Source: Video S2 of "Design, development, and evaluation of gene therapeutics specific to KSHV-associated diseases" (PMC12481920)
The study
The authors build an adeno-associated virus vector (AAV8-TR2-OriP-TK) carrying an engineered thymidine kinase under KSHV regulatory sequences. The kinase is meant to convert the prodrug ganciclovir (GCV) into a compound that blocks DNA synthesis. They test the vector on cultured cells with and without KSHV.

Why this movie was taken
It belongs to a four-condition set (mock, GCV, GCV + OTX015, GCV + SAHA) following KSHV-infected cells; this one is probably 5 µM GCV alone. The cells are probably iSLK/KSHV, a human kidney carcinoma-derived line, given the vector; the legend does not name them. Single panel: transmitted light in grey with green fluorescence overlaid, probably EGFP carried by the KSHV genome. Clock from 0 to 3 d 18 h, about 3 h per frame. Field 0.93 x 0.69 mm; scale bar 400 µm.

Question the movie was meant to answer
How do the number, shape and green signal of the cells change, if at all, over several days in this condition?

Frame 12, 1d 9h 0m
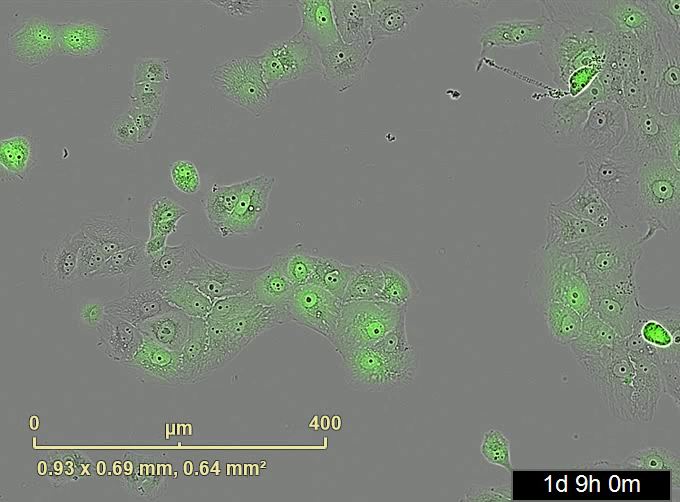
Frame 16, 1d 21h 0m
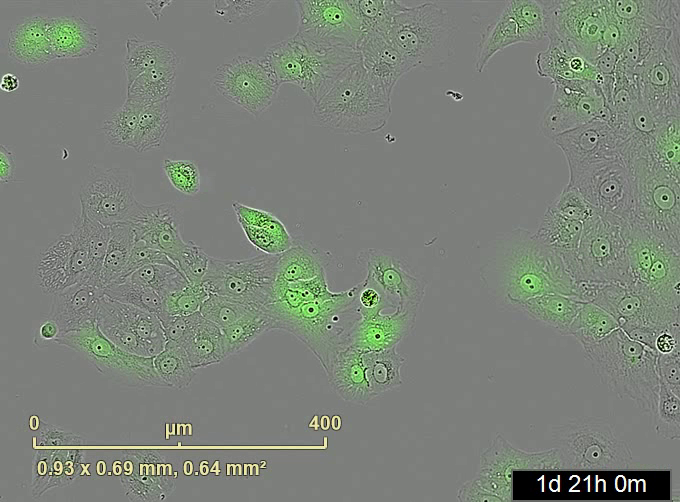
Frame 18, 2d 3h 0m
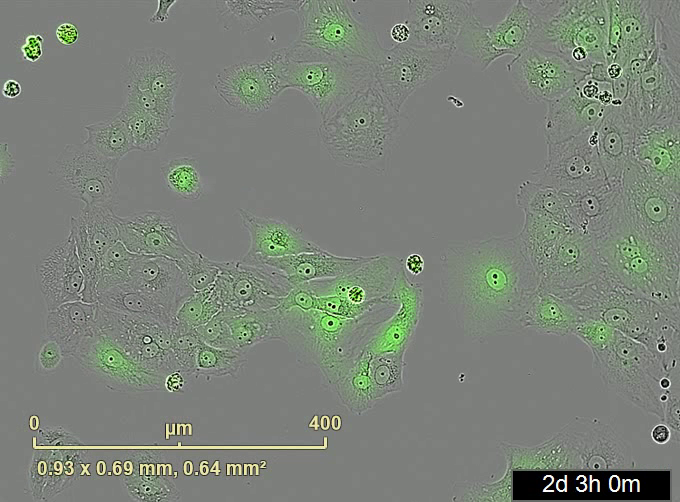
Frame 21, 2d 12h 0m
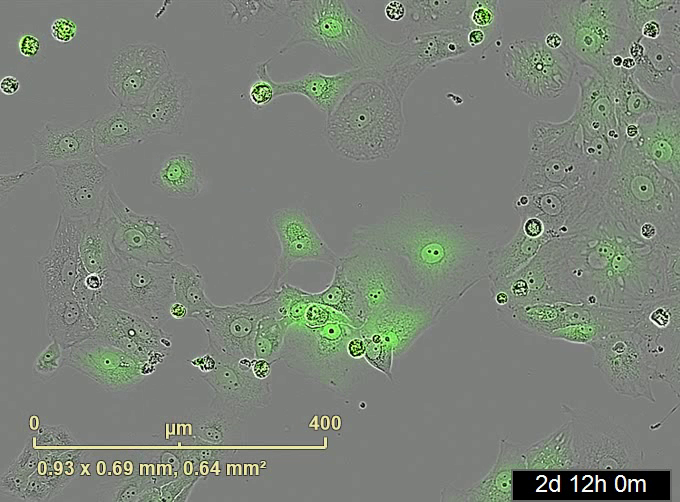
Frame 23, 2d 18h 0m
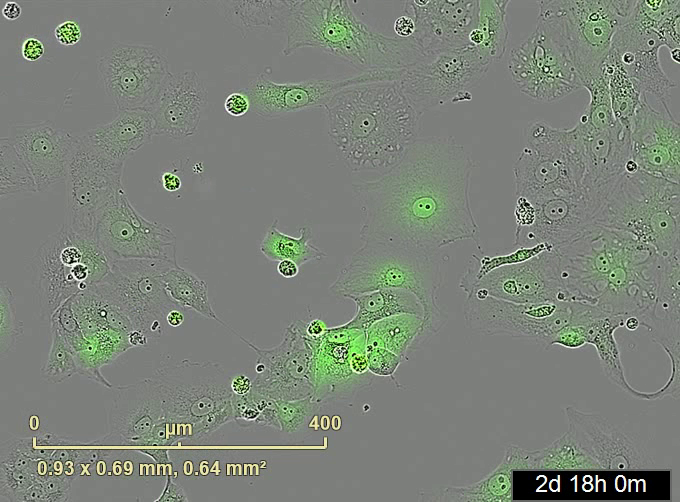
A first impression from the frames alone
A probable failed division gives a binucleate cell that survives nearly two days before dying. Seen: a single-nucleus cell rounds, stays round at 36 h, and by 42 h a spread cell with two adjoining nuclei occupies the area. It later looks vacuolated and gives way to granular bodies at 84-87 h. Inference: this is mitotic exit without cytokinesis followed by delayed death, which would place damage in the cycle after replication rather than as an immediate S-phase block. Identity across the gaps is inferred.

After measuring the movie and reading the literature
One probable failed division, death two days later
In a virus-infected culture given the killer-gene drug, one cell rounded up, probably came back as a single cell with two nuclei instead of two cells, and disappeared into dead-looking bodies about 50 hours after rounding; whether the drug caused this is untested.

A cell that enters mitosis normally leaves as two. Did one cell in this ganciclovir movie leave as one cell with two nuclei and die much later? The tests that would settle it cannot be run here: minute-scale tracking, a membrane marker, and drug without vector. The available control does not clear the claim, since 1 of 3 close-nuclei mock cells I followed also stayed multinucleate-looking for about 30 h.

The raw sequence is largely there, for one cell. A bright cell with one nucleus about 27 µm wide is spread until 30 h. At 33 h a rounded body takes its place; at 36 h a blebbed body lies nearly 90 µm away with a thread leading back. At 39 h, earlier than reported, a green cell has spread another 95 µm away under a granular ball. At 42 h two touching nuclei are visible, one lobed with a satellite. They share one cytoplasm, later vacuolated, until about 81 h; at 84 h granular green bodies remain.

Identity from 33 to 39 h is the weak link. The margin from which a replacement cell would have to come is blank at 36 h, and regional green shows no step. The jumps, the blebs, the debris and the display ceiling keep this from proof.

Whether 'two nuclei' means one cell is the second. One clear division in this movie separated within 12 h, and a mock pair later showed a boundary. But another mock pair looked like one binucleate cell for about 18 h before both divided again. The target's 39 h without a boundary exceeds both, so true binucleation is likely, not certain.

A second cell in the main movie went from one very large nucleus to two in one outline at 36 h, kept them to 69 h, and a granular body lay there at 72 h. That makes two probable cases, without a denominator.

The interpretation goes further than this. Two separate nuclei suggest failed cytokinesis, not slippage in the strict sense. Nothing here places drug damage in the cycle or shows that ganciclovir caused the failure.

The paper uses the videos for growth inhibition. Its counts rise to day 2 and then fall, its pathway analysis shows a DNA damage response and apoptosis, and Fig S3B plots bulk GFP only. All are compatible with delayed death after a damaged cycle; none reports division fate. Failed cytokinesis and abortive mitosis after replication stress are known (abstracts), and the related kinase kills even non-dividing neurons. I rate this a probable but ordinary example, of modest interest.

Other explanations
1. The rounded cell died and an already binucleate cell moved in. For: blebs at frame 13, granular ball and debris at frame 14, new cell reaching the right edge. Against: blank right margin at frame 13, so an incomer must cross more than about 60 µm in 3 h; no step in crop green. Probability 0.17.

2. Two unseparated sister cells. For: sisters mimic a binucleate for 6-9 h here and about 18 h in mock. Against: 39 h without boundary, one ring of vacuoles around both nuclei. Probability 0.15.

3. One daughter died (the ball) and the survivor is multilobed. For: position and time. Against: the second nucleus lies where the ball was. Probability 0.1.

4. Cell fusion: nothing seen favours it. Probability 0.03.

5. As to cause, background failed divisions of the line. For: 1 of 3 mock cells followed stays multinucleate-looking for about 30 h; giant cells in mock. Against: no rate measured in either condition. Not excluded.

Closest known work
Opened: PMC12481920 (source): same movie, bulk delayed loss, DNA damage response and caspase 3; no single-cell division fate. Opened: PMC8834506 (passages), the nearest paper on the kinase: SR39-type kinase with ganciclovir; even post-mitotic neurons with ubiquitous expression are killed, so death need not follow a division; the passages returned do not describe binucleation. What is left as new: one or two probable failed divisions with later death, in this vector setting.

Abstract only, not opened: PMC7355123 (replication stress and abortive mitoses in stem cells), PMC5355243 (live imaging of binucleates after failed cytokinesis, asbestos), PMC12832742 and PMC9520339 (survival after failed mitosis under antimitotics).

From memory, untested: 1990s reports that HSV-TK/ganciclovir cells finish one S phase and arrest or die in the next cycle. Searches did not retrieve them.

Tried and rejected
Identity by integrated green: compatible, not decisive (saturation, block compression). Automatic nucleolus detection for displacement: 204 then 306 detections in successive frames, dropped. Rate of binucleates per movie: not run to a number, because boundaries are unresolved, sisters mimic binucleates, and mock becomes crowded. GCV+SAHA candidate: two cells with a boundary. Mock pair of checks: sisters that divided again. Mock pair of a check: boundary at frame 18. Mock cell of checks: unresolved, counts against drug specificity; partly cut by the clock box.

